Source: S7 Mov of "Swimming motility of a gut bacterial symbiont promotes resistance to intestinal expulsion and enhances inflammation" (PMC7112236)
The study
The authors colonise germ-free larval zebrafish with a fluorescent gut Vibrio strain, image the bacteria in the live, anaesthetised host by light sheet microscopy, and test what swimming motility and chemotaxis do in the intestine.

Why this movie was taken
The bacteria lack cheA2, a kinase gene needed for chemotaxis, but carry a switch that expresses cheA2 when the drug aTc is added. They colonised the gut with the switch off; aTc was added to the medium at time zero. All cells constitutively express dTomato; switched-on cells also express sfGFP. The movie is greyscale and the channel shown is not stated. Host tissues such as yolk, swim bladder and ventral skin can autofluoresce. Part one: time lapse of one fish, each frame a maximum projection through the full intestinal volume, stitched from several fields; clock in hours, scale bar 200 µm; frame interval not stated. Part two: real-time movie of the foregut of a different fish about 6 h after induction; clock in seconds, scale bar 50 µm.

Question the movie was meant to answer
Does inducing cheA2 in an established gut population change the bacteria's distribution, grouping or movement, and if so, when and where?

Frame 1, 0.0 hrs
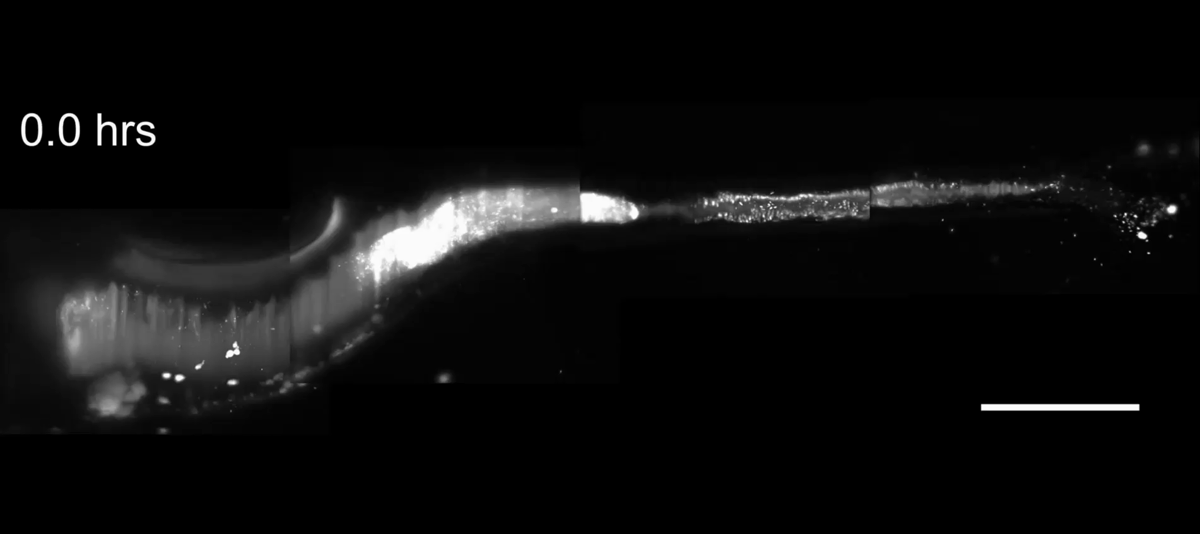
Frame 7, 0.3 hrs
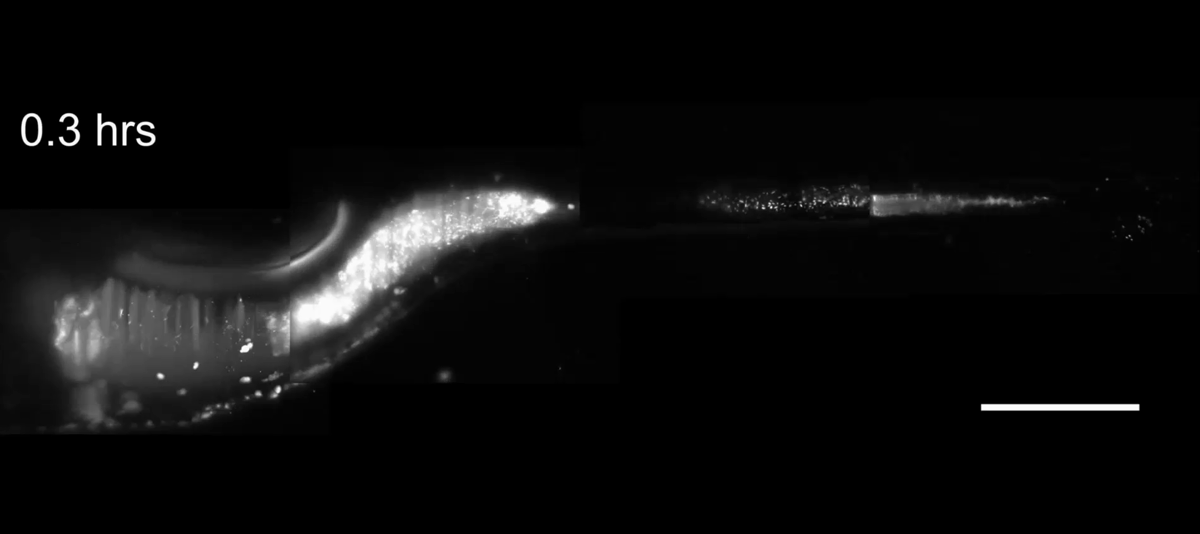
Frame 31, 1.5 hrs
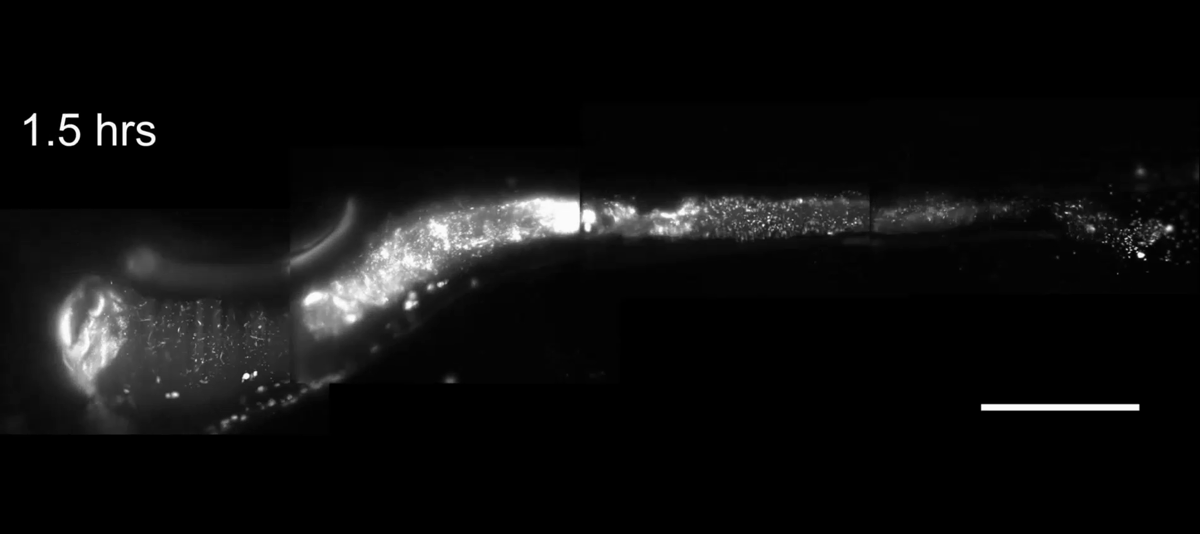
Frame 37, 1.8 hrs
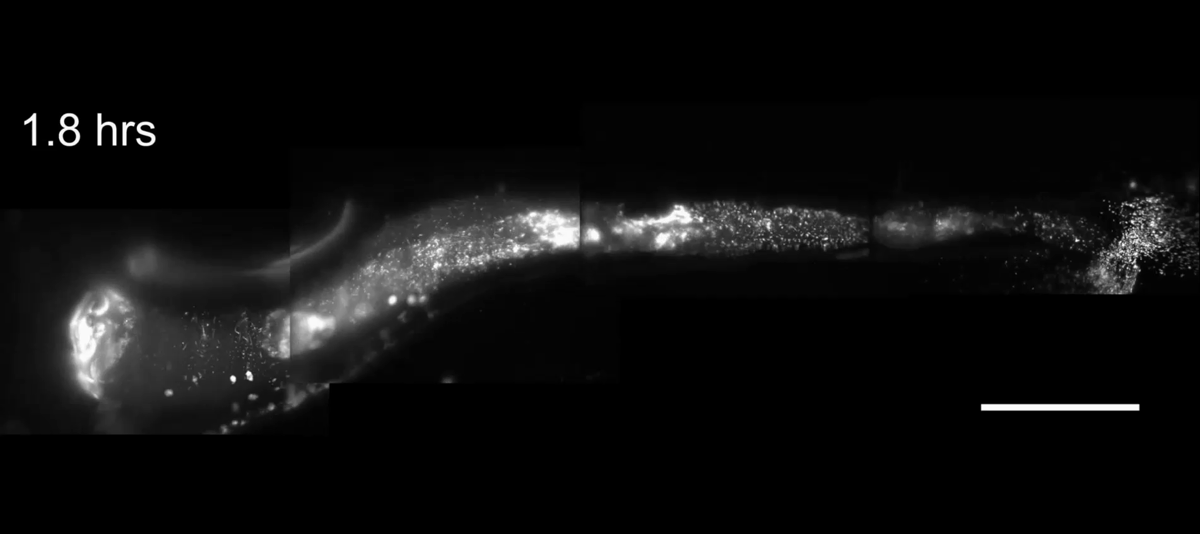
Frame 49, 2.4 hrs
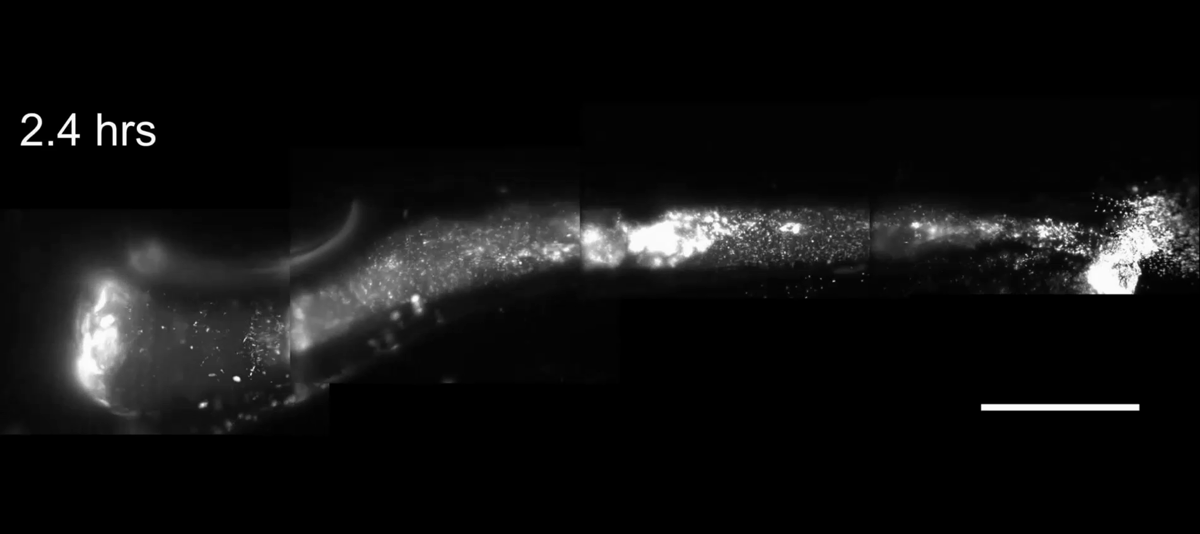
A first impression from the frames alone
An established, tailward, clumped population moves its centre headward after cheA2 induction and becomes mostly separate cells in the foregut. Seen: at 0.0 h the bulb has haze, few resolvable cells and a weak front patch, and dense masses fill the taper. Separate bulb points increase by 1.2-1.5 h, fine cells fill the taper across its width by 2.4-3.6 h, and the bulb front becomes a large saturated mass by 5.7 h. The bulb population survives a constriction at 4.5-4.8 h. Inference: restored chemotaxis can reorganise a resident population within a few hours rather than only helping entry. Growth, gut flow and existing motility remain alternatives.

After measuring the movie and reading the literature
Restoring chemotaxis refills the zebrafish foregut with bacteria
In one fish filmed after a missing chemotaxis gene was switched back on, separate bacteria filled the front of the gut and a front mass grew within hours, as the authors already show and annotate, but the film is too saturated to tell whether the population's centre moved headward and cannot by itself show the cause.

What is missing comes first. The film shows one fish, with no uninduced or empty-switch partner and no pre-induction frame, and its bright masses are saturated. It cannot show that cheA2 caused the change, nor measure where most of the bacteria were.

A Vibrio lacking cheA2 swims but cannot steer, and in larval zebrafish much of it forms clumps. When the gene is switched on, the first reader saw the population move headward and become mostly separate cells in the foregut.

Part of this is plainly there. Resolvable points exceed the first stack in 19 of 19 later stacks in the bulb and 19 of 19 in the taper. The front patch, unsaturated until about 1 h, is 45% saturated at 5.7 h. The gut narrows at 4.5 h and the bulb population stays.

Two parts do not stand. The headward centre appears only when the view stops at the end of the taper. Over the whole gut, the displayed centre is tailward of the start in 12-14 of 19 stacks, moving back headward after 3.6 h; but if saturated bulb pixels are undervalued ten-fold, it is tailward in 0 of 19. The direction is undecided. Meanwhile a bright mass leaves the taper and appears in the midgut, so clump loss alone would make the front view look headward. 'Mostly separate' also fails: 40% of late displayed bulb signal is saturated and unresolved.

The timing needs correcting. All 4 Fig 5D panels match movie frames, with the figure's times 3 h later.

Is chemotaxis the cause? Probably in part, on the paper's evidence: 6 induced fish are foregut-shifted against 6 uninduced at 24 h. The other movies are mixed. A motility-switch fish also gains foregut points, but not foregut brightness. A plain Δche fish gains no points (0 of 15 bulb, 0 of 9 taper) yet nearly triples its bulb signal with no switch. The brightening here is slower than the growth rate reported for Δche, so growth in place could supply the front mass, though saturation makes that only a consistency check.

The authors have this already. Fig 5D shows this fish and labels the aggregate, motile cells, dispersal and 'relocalization/growth'; the caption reports the rise of planktonic foregut cells; the review file says the front layer is present at 3 h, expands, and is presumed to be fed in part by relocating cells. What is left is a caution about this single film: foregut filling is clear, net headward movement is not measured.

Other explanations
1) Growth in place of the front patch. FOR: patch present at frame 1; displayed bulb signal rises about 0.48 per h from 2.4 h, below the reported in vivo Δche rate 0.9 ± 0.4 per h, n=5; all gut segments brighten. AGAINST: saturation understates the rise, so the comparison is only a consistency check; it does not explain taper filling. About 55% as the larger source of front mass; compatible with the best explanation.
2) Ordinary Δche fluctuation with existing motility. FOR: S3 Δche bulb signal 10.5 to 29.6 uninduced; swimming Δche cells in S1; lit taper also widens in S3. AGAINST: no point gain in S3 (0 of 15 bulb, 0 of 9 taper); Fig 5C groups. About 25% as sufficient.
3) Gut flow removing the clump, which makes the front view look headward and planktonic. FOR: dense mass shifts to the midgut. About 75% as a contributor to the x<580 shift; does not explain new cells.
4) Rising reporter brightness (channel unstated) or scatter. FOR: swim-bladder region brightens 25 to 131 late. AGAINST: dark background stays near 2-4 grey levels; objects rearrange. About 10% as a major cause.

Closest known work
Nearest: PMC7112236 (opened; the source): same fish, same finding, same growth/relocation ambiguity. Left over: only that the clump passes tailward meanwhile and that the whole-gut centre over these hours is not plotted and not decidable here. PMC8514234 (opened in passages): cluster sizes for eight strains including Δche and Δmot; no induction in the passages read. PMC11708011 (opened; search passages): Vibrio T6SS and gut contractions; only a citation of the source matched. PMC6178617 and PMC13229379: listed, not opened.

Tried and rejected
My first claim of a net tailward centre 'at every threshold' is withdrawn as a statement about bacteria: it reverses if bulb saturation is undervalued about 5-10 fold. My first statement that plain Δche does not fill its taper is narrowed: lit width does grow at one position in S3, point counts do not. Minimum-subtracted centre: same tailward sign, same saturation limit. Early stacks are noisy: the first has a midgut clump that is gone at 0.3 h; against the median of the first five stacks, 15 of 15 later displayed centres are tailward. Growth fits are limited by saturation. Swim-bladder arc unusable as a brightness reference. Ventral host spots inflate early bulb counts; points cannot separate swimming from stuck cells. Two searches for earlier in vivo restoration of chemotaxis gave nothing closer.

